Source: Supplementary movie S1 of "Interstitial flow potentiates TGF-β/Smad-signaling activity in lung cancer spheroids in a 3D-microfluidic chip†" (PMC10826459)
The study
The authors embed spheroids of A549 human lung adenocarcinoma cells in gelatin methacryloyl (gelMA) hydrogel in the middle channel of a chip. They test how interstitial flow, driven by a pressure difference across the gel, and added TGF-β affect signalling, vimentin expression and cell motion.

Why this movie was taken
It is one of a pair used to examine cell motion at the spheroid edge, with and without flow. Both have 10 ng/mL TGF-β. S1 has flow (0.45 µm/s, 30 mbar), applied from top to bottom according to the paper; S2 has none (0 mbar). The cells carry GFP (Smad signalling) and RFP (vimentin) reporters, but this movie is bright-field only, so no fluorescence is shown. Single panel, 20× objective, one image per hour, printed clock 0 to 72 hours, 73 frames. Scale bar 100 µm.

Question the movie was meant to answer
Do cells at the edge of the spheroid move during the recording and, if so, where and how much?

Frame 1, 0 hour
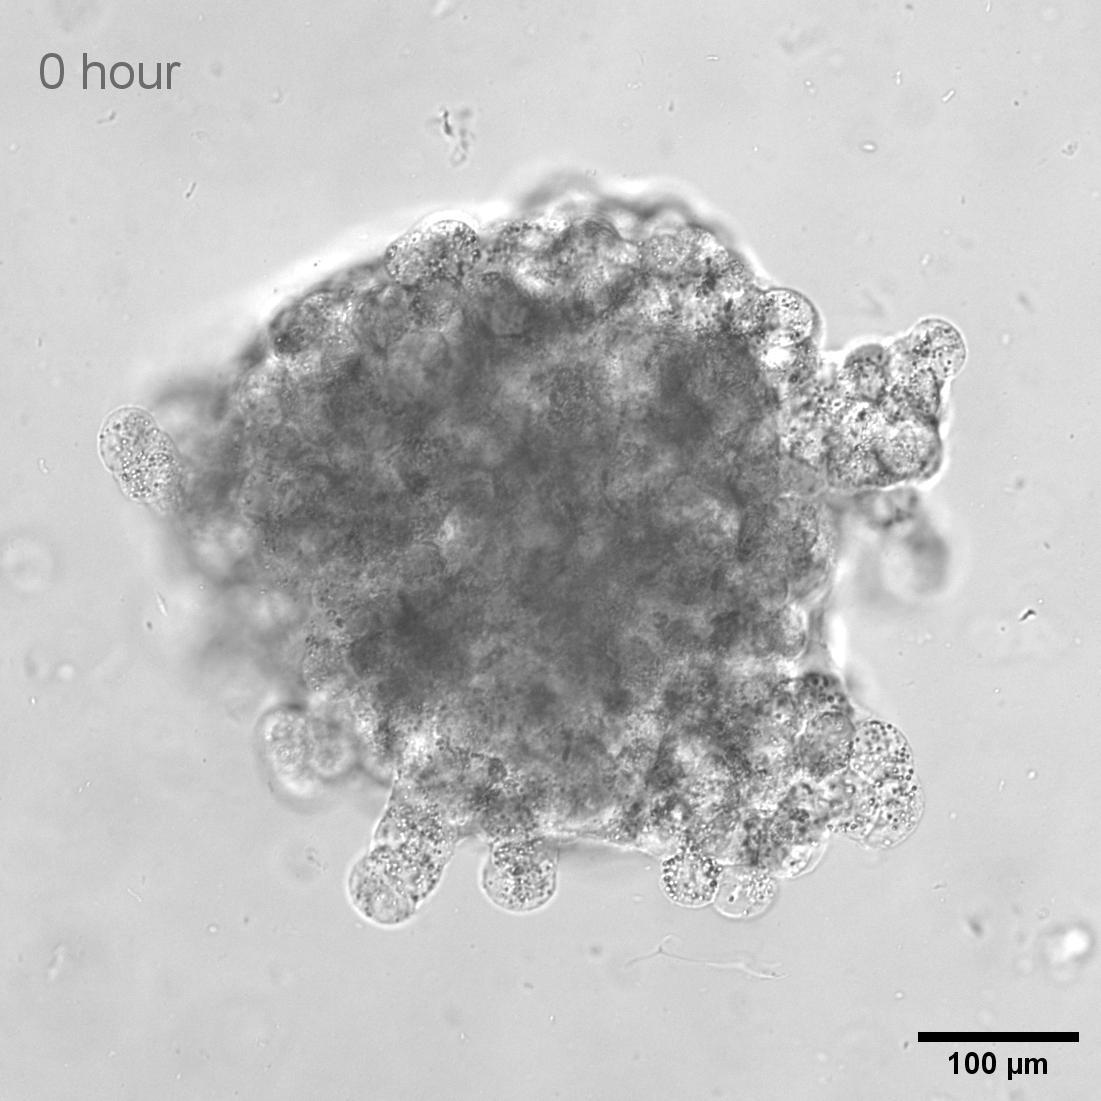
A549 cells, derived from a human lung adenocarcinoma with alveolar type II features, have packed into a spheroid roughly 400 µm across, held together by cell-cell adhesions and surrounded by gelMA. The gel gives cells adhesive and protease-cleavable sites but also confines them, so a cell leaving the mass must deform, pull on or degrade it. In other work, TGF-β acts through its receptors to phosphorylate Smad2/3, which drives a partial or full epithelial-mesenchymal transition: weaker junctions, more vimentin, more motility. Interstitial flow could add shear and pressure on edge cells and carry ligand to them. The experiment asks whether those cells then move; bright-field cannot report Smad or vimentin activity.

At the start, the core is too thick and light-scattering to resolve individual cells, while the rim is already uneven. Rounded, granule-filled cells bulge from the lower border and one flank, and a multicellular lobe projects from the opposite flank. The granules are probably vesicles, lipid droplets or lamellar bodies. These bulges have smooth, blunt outlines without evident spindle shapes or thin leading protrusions, so they may be loosely attached cells left from spheroid assembly or embedding rather than invaders. One frame cannot show motion; these bulges are the baseline for judging it.

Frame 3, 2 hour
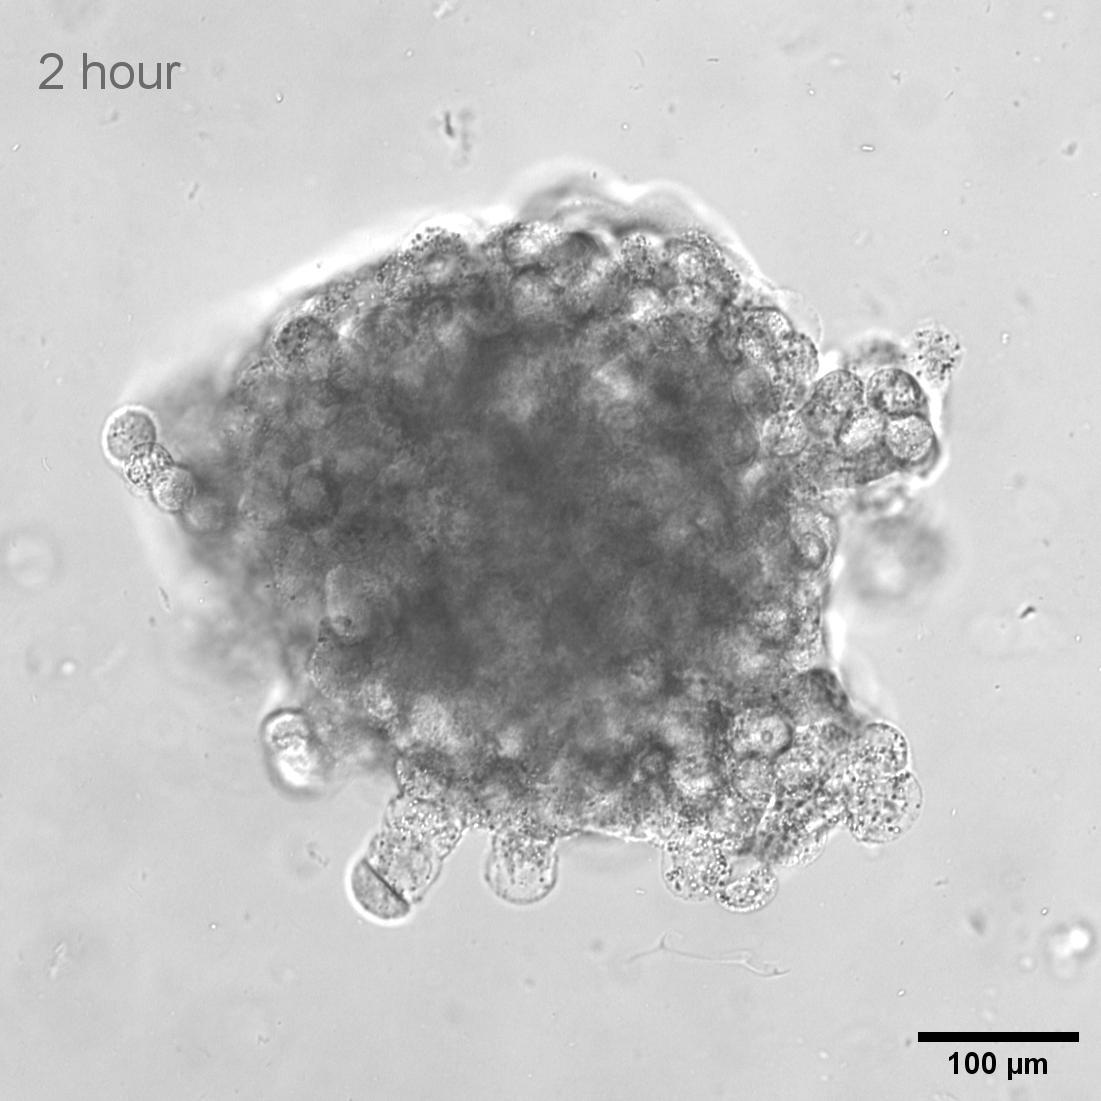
The edge cells are rounding up and shrinking inside the spaces they filled at embedding, rather than leaving the spheroid. On the upper border beside the lobe, a granular cell that filled a smooth bulge at 0 hours pulls back within an hour and leaves a clear dome of the same outline, so the gel keeps the cell's footprint. On the flank opposite the large lobe, a smooth granular bulge resolves into a chain of distinct round cells. Cells within the lobe also round up, and its outermost cell shrinks and turns ragged and granular, perhaps from stress or early death. At the lower border, one bulge gains a sharp boundary between its end cell and the cells behind. Bulge tips stay within a few micrometres of their starting positions, and no spindle-shaped cell enters the gel.

Cortical actomyosin tension and loosened contacts probably drive the rounding, perhaps after embedding or a change in pressure or medium. In other work, A549 cells in TGF-β lose E-cadherin and elongate over one to three days (PMC1177991), so EMT is an unlikely main cause. A small focus change could sharpen some borders, but not readily explain the whole chain or the emptied dome.

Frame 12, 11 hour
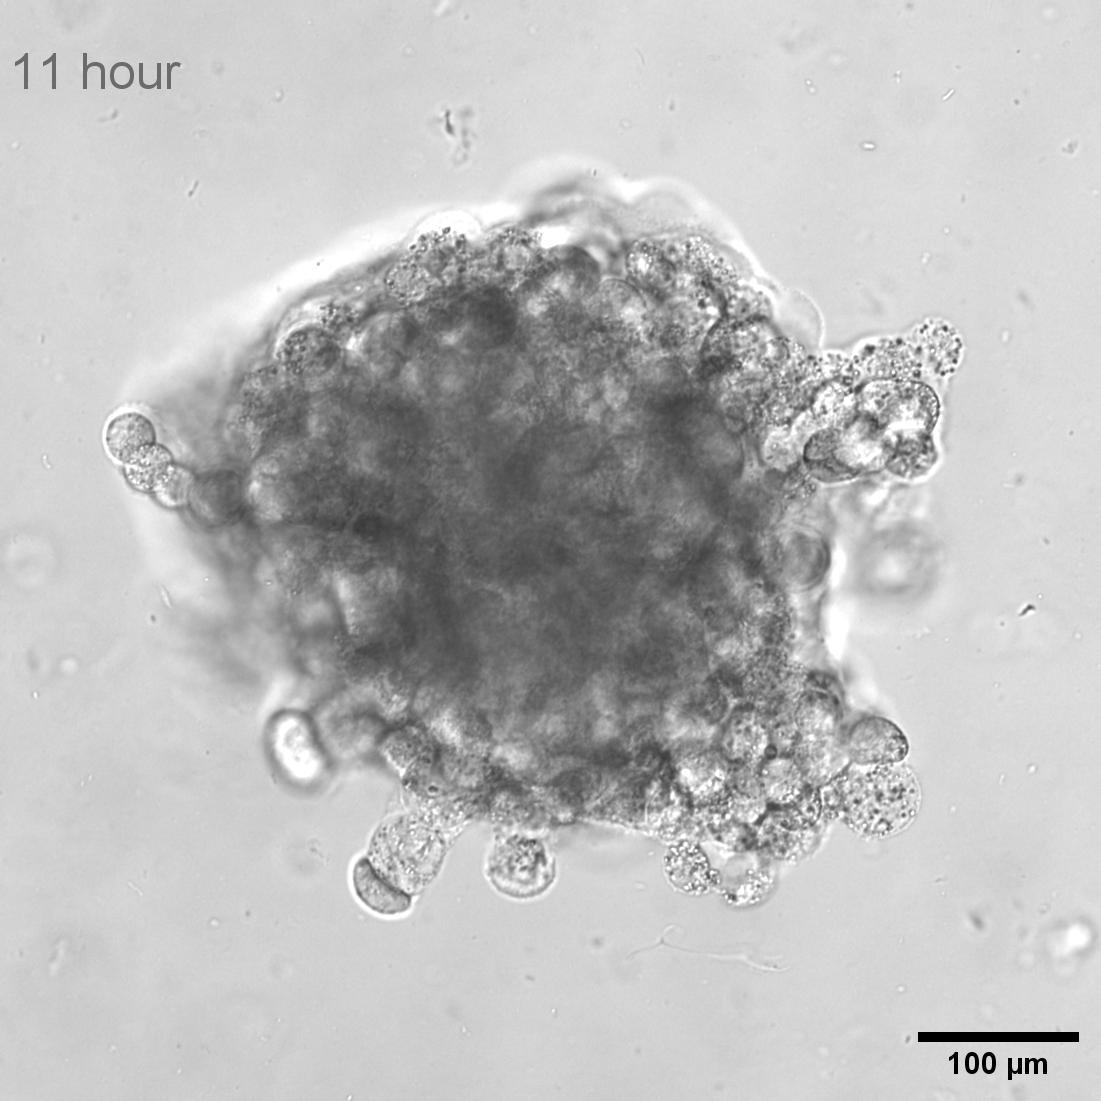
Part of the rim has stopped moving while other edge cells slide past one another within the spheroid's existing outline. In the large lobe, the separate round cells regroup into a tighter cluster on one side and keep rearranging every hour. Its ragged tip does not: from about 4 hours its granules hold their pattern almost as steadily as specks in the gel, so that material is probably inert, dying or dead.

At the lower border, the downstream side if this is the flow movie, the middle bulge changes from a broad column into a ball with a narrow neck, its contents clumped centrally. This is complete by 4 hours, and its granules then also stay fixed. The neighbouring end cell flattens into a crescent as the rounding cell behind presses against it.

The gel shortens by about 0.6% along the flow axis within 6 hours, its lower part closing in by 3–5 µm by about 12 hours while its upper part hardly moves. Cell traction or compaction of the gel could do this. Bulge tips move with the gel rather than through it. The clear dome beside the granular cells on the upper border keeps its outline, as expected of an emptied gel pocket. No spindle-shaped invader is visible.

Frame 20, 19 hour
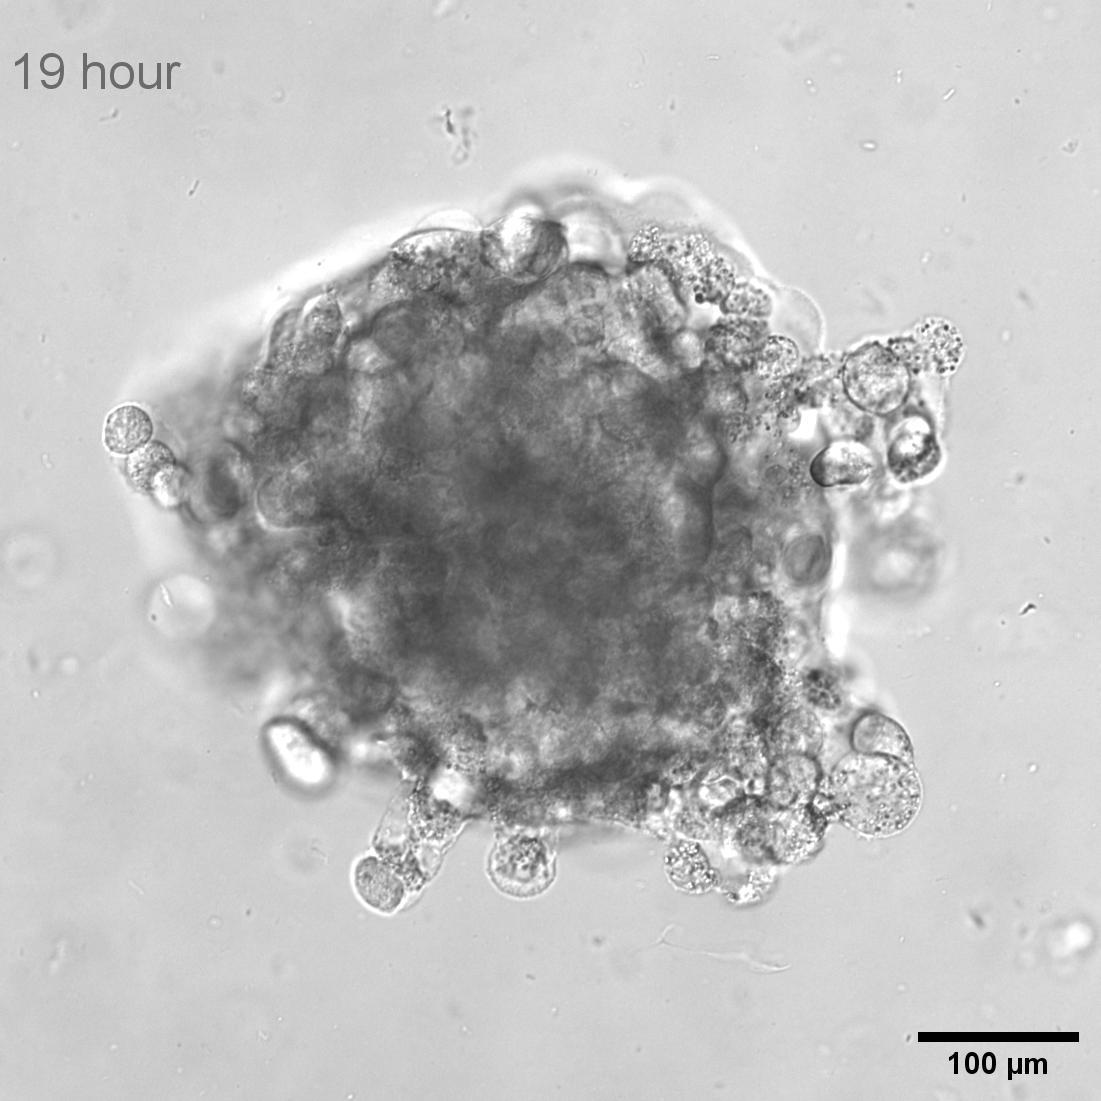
The spheroid is sorting into a cohesive core and a looser granular rim. From about 14 hours, a smooth, curved border emerges inside the rim near the large lobe, and bright gaps open beside granular cells left outside it. Viable cells are probably tightening their contacts through adhesion and actomyosin tension, excluding weakly attached or dying neighbours; a focus change could sharpen this border, but less readily explains the gaps. In the lobe, clustered cells separate again into distinct round bodies, so the earlier regrouping was temporary.

At the lower border, the broad cell behind the crescent collapses between 12 and 14 hours into narrow, granular strands, and the crescent rounds up. This supports the earlier idea that its neighbour was pressing on it; the neighbour may have retracted or died. The tips scarcely advance.

Large round cells now occupy the upper border near the clear domes, suggesting local movement into existing space. A blurred round body appears beside the chain-bearing flank, but its origin is unclear. No clear gel invasion is visible.

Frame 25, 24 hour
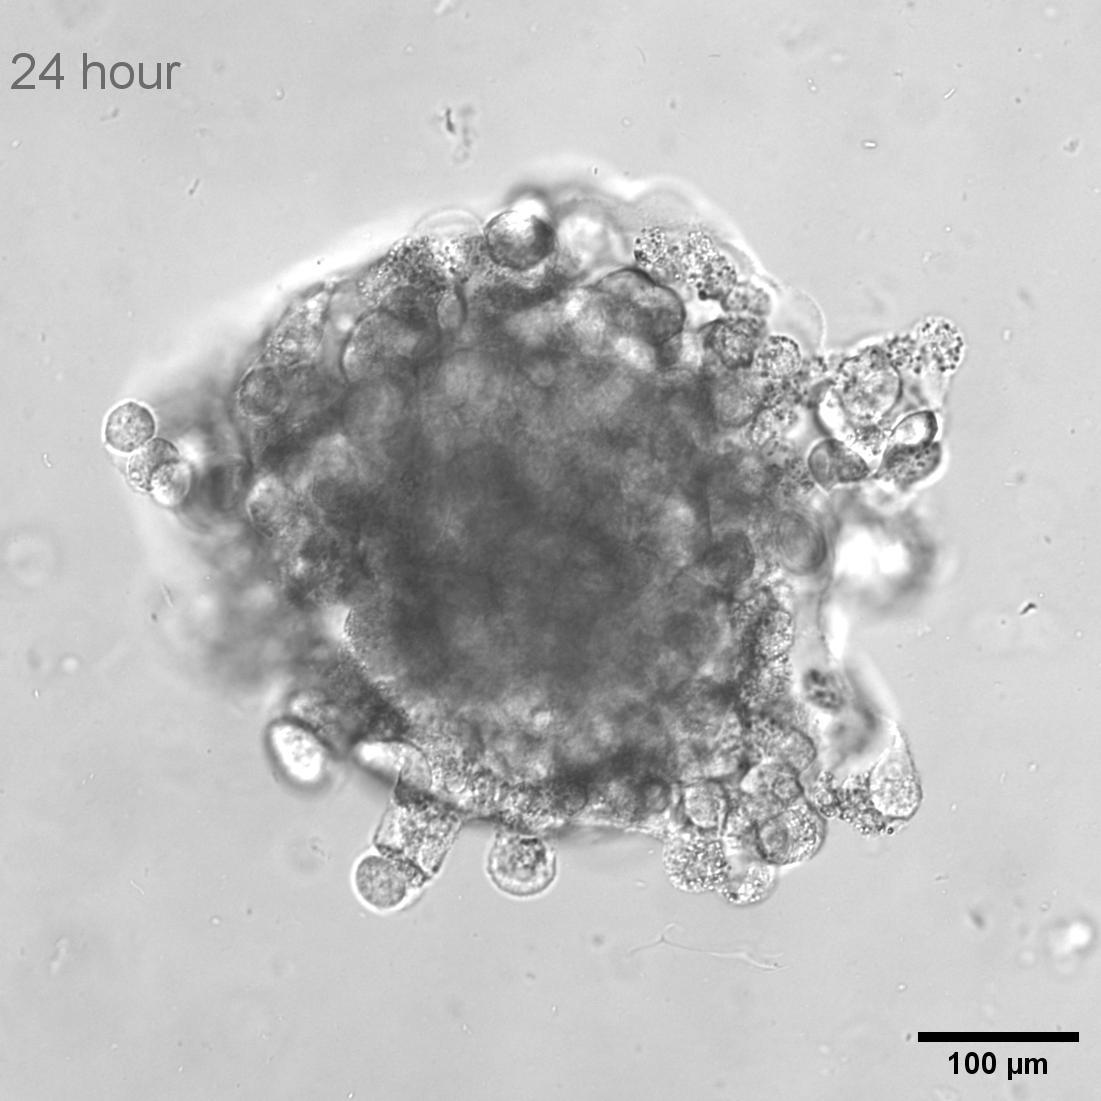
Edge cells keep reshaping and moving into spaces left by their neighbours, without extending the spheroid's outline. At the corner below the large lobe, a swollen granular cell capped by a smaller one shrinks, mostly between 20 and 22 hours, leaving granular material; a smooth, teardrop-shaped cell then occupies part of its space, probably the former cap cell. Emptying could reflect retraction or death, and the gel seems to preserve the pocket.

In the lower bulge reduced to strands at 14 hours, granular cell material fills the column again behind the same end cell. This favours retraction and re-entry over simple death, though a different cell may have moved in.

At the lobe's base, a round cell draws out into a hooked shape along the flank, then rounds up by 24 hours, suggesting reversible adhesion and contraction. Smooth, rounded contours also sharpen along the upper and lower core, consistent with continued sorting, although focus may contribute. Bulge tips and the round-cell chain stay put, so no gel invasion is evident after a day with TGF-β.

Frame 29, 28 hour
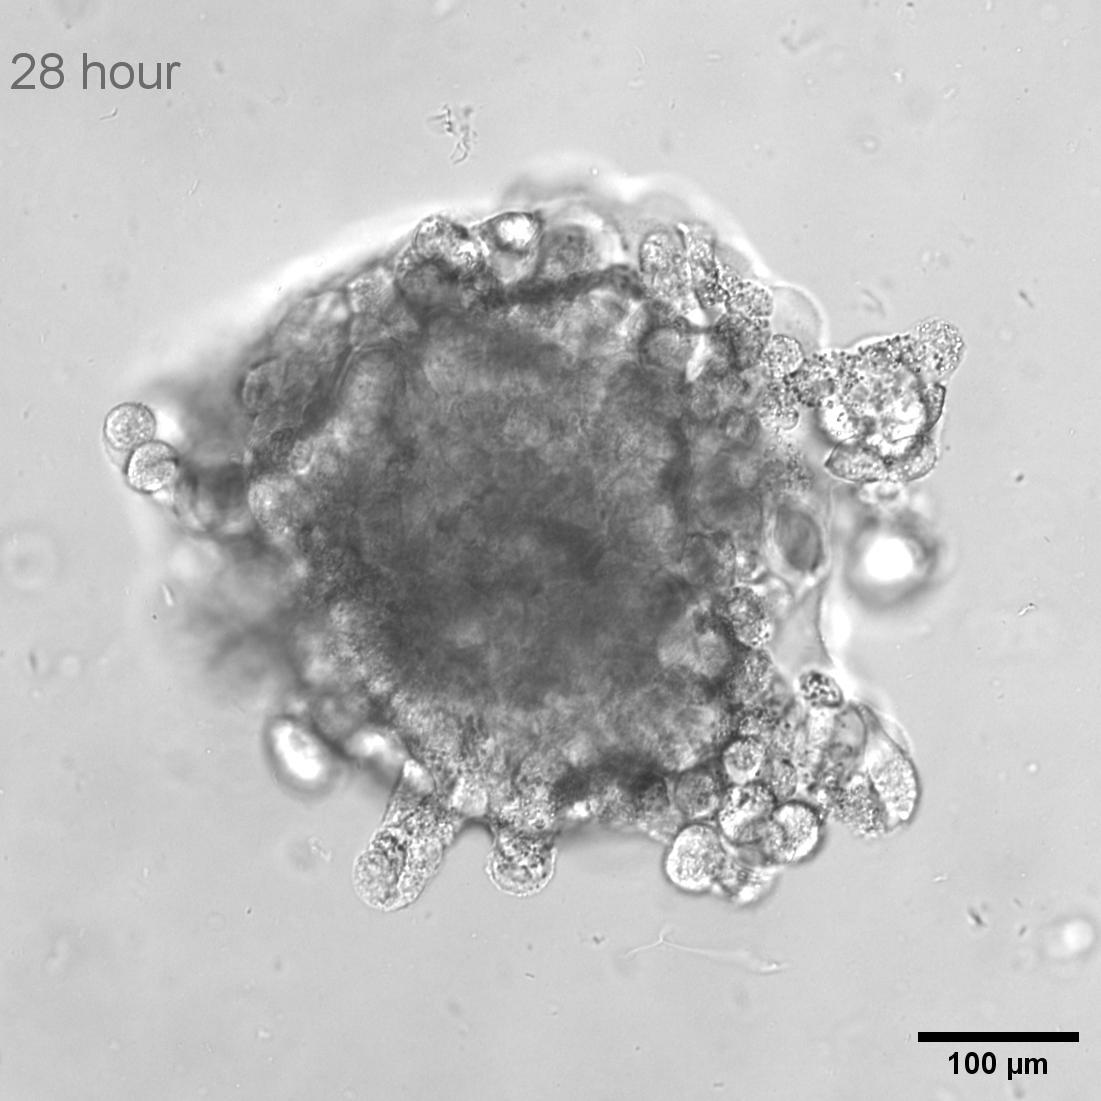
Rim sites that had lain still for most of a day begin to move. In the middle lower bulge, the granules fixed since 4 hours break their pattern between 26 and 28 hours and the neck widens, while the next bulge toward the corner refills with granular cells from about 22 hours. The column's end cell, almost unchanged until about 18 hours after its earlier rounding, loses its sharp boundary with the column between 27 and 28 hours, suggesting renewed contact rather than proven fusion. Stalled cells may be recovering, or viable cells may be arriving from behind to replace inert ones; bright-field cannot tell these apart. A small focus shift at 28 hours exaggerates the last step but cannot explain the earlier refilling.

Elsewhere, cells keep exchanging places. The lobe's round cells pack together again by 27 hours, and those on its lower side flatten around the cluster. At the corner below, the teardrop cell rounds up at 26 hours, then broadens, supporting reuse of a preserved pocket. On the opposite flank, the three-cell chain shows only two clear cells; the innermost probably rejoined the spheroid or slipped out of focus. A dark seam along the upper core fits continued sorting, though focus may contribute. All tips stay put, and no invasion is visible.

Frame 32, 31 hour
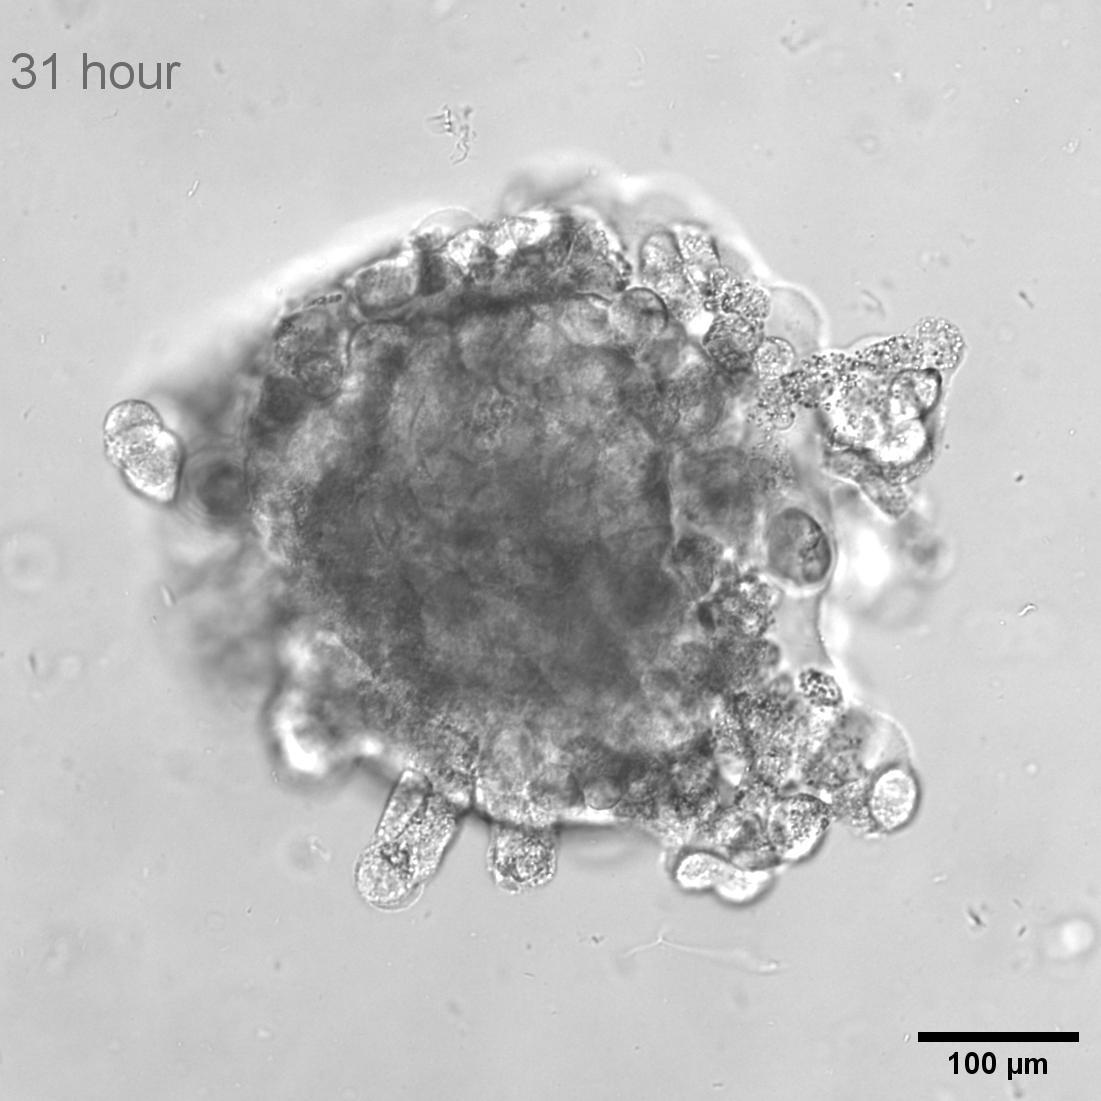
The rim cells keep rounding, flattening and regaining contact within existing pockets. In the middle lower bulge, granules rearrange every hour, so its awakening at 28 hours was real and not only a focus change. On the lobe's opposite flank, the two chain cells draw together by 30 hours; by 31 hours the inner one elongates and presses into its neighbour, probably through renewed adhesion and contractility, while the chain's tip stays put. At the corner below the lobe, the broad cell against the pocket wall shrinks into a ball by 29 hours, leaving a clear dome behind; the gel again holds its shape after a cell withdraws. Nearby round cells remain distinct until 30 hours, then flatten together. In the pocket between lobe and corner, a cell spreads, narrows at 30 hours, then reappears round, or a neighbour replaces it.

The lobe's lower side now forms a granular point roughly 10–15 µm farther out, a possible local protrusion, although a small cell already lay there and an out-of-focus body sits beyond. The lower bulge tips do not advance, so sustained invasion remains unproven.

